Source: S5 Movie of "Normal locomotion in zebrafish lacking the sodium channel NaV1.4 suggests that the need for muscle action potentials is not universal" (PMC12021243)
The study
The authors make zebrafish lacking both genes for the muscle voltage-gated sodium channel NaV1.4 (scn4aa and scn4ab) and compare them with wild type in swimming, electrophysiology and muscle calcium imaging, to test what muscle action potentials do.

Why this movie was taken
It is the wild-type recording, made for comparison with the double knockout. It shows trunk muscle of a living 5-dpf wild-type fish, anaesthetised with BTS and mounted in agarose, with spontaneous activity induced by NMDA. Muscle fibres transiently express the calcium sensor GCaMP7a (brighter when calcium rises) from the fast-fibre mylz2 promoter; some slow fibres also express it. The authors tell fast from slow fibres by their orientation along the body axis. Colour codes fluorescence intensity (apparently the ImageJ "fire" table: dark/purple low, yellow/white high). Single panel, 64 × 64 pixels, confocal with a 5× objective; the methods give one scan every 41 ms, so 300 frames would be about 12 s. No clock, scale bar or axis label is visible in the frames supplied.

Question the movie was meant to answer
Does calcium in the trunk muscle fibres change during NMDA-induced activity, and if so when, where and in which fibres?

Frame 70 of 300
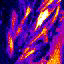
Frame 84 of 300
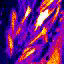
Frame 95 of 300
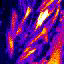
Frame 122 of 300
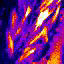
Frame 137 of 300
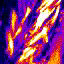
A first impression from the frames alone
The same wild-type fibre shows graded calcium steps along its length. Seen: the upper steep fibre takes large steps at 7, 137 and 241, moderate ones near 77 and 197, and a small lengthwise step by 300; the notes estimate that last step at about a third of the first. The weak oblique fibre ranges from hardly rising to strong. Known: an action potential is classically close to all-or-none, although spike number and residual calcium can vary the signal. Inference: the steps could be different spike counts, or synaptic potentials that release calcium without a full spike even with NaV1.4 present. This bears on what the knockout comparison can show. GCaMP7a nonlinearity prevents reading step size as calcium.

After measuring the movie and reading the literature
Same fish muscle fibre gives large and small calcium pulses
In one normal zebrafish larva, a region that looks like a single muscle fibre gave calcium pulses that varied about fourfold in size, but the movie cannot tell whether a small pulse means fewer muscle spikes, no spike at all, or activity in an overlapping fibre.

The deciding test is missing: no voltage was recorded, so no calcium step can be assigned to a spike or to a synaptic potential. What follows concerns sizes in one wild-type fish.

The reader saw one trunk fibre take calcium steps of different size, and that is right. With colour converted back to intensity, a detector that did not know the listed frames finds 15 sudden rises in the upper steep region: five large (57 to 71 units) and ten small (17 to 29), against three falls of equal strictness. A second colour conversion keeps all 15. After subtracting neighbouring tissue, all five large but only six of ten small steps remain, so four small ones may be stray light. One fall is as big as a small step. The last step is about a third of the first, as judged. The weak oblique fibre gives five large steps and one small one, and little at other events; in the pair, one step favours one member, so part of its range is two fibres.

Some events have their own map, so this is not lamp flicker. Size does not follow resting brightness (r = 0.25). Twelve of 14 events are nearly complete within two frames, which makes long spike trains unlikely but allows one to a few spikes. Large events are shared by neighbouring fibres; small ones are not clearly shared.

Fewer spikes, synaptic potentials without a spike, and an overlapping fibre all remain possible. For the second: the voltage sensor of release moves in a graded way (S11B), and knockout fibres also give unequal steps. Against it: the paper's simulated full synaptic potential is near maximal (Fig 4G). For overlap: the neighbouring strip carries 17 to 56 per cent of a step and the fibre looks forked. Against: one source fits both halves (p = 0.15), a weak test.

The source paper plots unequal peaks for two other regions of this movie (S6C) without discussing size, and calls the events concurrent in fast and slow fibres. The nearest known work already records larval fast fibres moving between spikes and subthreshold potentials in one bout, with calcium scaling with movement strength (PMC11697752). Isolated adult fibres give graded, TTX-insensitive calcium signals (PMC12604801). What is left is a fibre-level example in NMDA-driven wild-type muscle, and a caution: these wild-type transients should not be read as one spike per step. A paired voltage recording would decide.

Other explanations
The three mechanisms below may coexist, so their probabilities are for 'main source of the small steps'.

R1, fewer spikes: 0.40. For: several spikes per cycle are reported after stimulation. Against: no reliable size quanta. A gap between small (<=35) and large (>=60, null-corrected) steps appears in this region, but flank subtraction narrows it (27 v 38), and the mixture and gap tests used a censored set and changed with the decode.

R2, EPP-driven release without a spike: 0.30. For: NaVDKO fibres, which lack spikes, give unequal steps; ACh responses in TTX (Fig 3, S7 Fig); TTX-insensitive graded signals in isolated adult fast fibres (PMC12604801); graded charge movement. Against: the paper's own simulation with all sites releasing gives a near-full 80 mV EPP, not a small one (Fig 4G, S11A); nothing in S5 marks a spike.

R3, overlapping fibre or out-of-focus light (5x/0.15 lens): 0.25. For: 4 of 10 small steps fail flank subtraction; the right flank carries 17-56 % of the step; left/right ratio varies 0.6-1.8; forked top. Against: one source fits both halves (chi2 18.3, 13 d.f., p = 0.15), though this test is weak; 6 of 10 small steps survive.

R4, sensor nonlinearity or display scaling: alters sizes, cannot make steps; the second decode keeps all 15.

R5, movement or focus: unlikely; BTX, drift at most 0.15 px, sharp rise and slow decay (tau 14-26 frames). Remaining probability 0.05 for R4, R5 and noise.

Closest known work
Nearest: PMC11697752 (opened, passages). 5-dpf larval fast muscle: jGCaMP7f amplitude scales with movement strength by muscle region, and recordings show fast fibres shifting from action potentials to subthreshold EPPs within a bout, with several spikes per cycle after stimulation. Same: graded activation of larval fast fibres. Left as new: unequal calcium steps event by event in one fibre-like region under NMDA; whether an EPP alone raises calcium in vivo is open in both.

PMC12604801 (opened, passages): isolated adult fast fibres, Ca2+ transients graded with field strength and TTX-insensitive; scn4aa/scn4ab mutants swim normally. Same: graded spike-independent release in wild-type fibres. Differs: adult, isolated, field stimulation.

PMC12021243 (source, opened). PMC6862566 (search entry only): aequorin calcium signals during embryo contractions; grading per fibre not shown in what I saw.

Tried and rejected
Discrete multiples: gap and mixture tests inconsistent between decodes and censored, so no quantal claim. Residual calcium as cause of size: r = 0.25. Longer rise for larger steps: only 241 among the large ones, and 105 among the small, takes three frames. Two sources inside the region: suggested by half ratios, not demanded by the one-source test (p = 0.15). Small steps as copies of neighbours: for nine small events the correlation with five other regions is -0.23 to 0.48, too few to decide. Knockout comparison of step sizes: one fish each, 5 v 4 dpf, different brightness and bouts; cannot reveal a missing spike class. Isolated-fibre movies: uninformative. Corrected from my first version: flank share (now 17-56 %), step 237 added, and knockout grading narrowed.

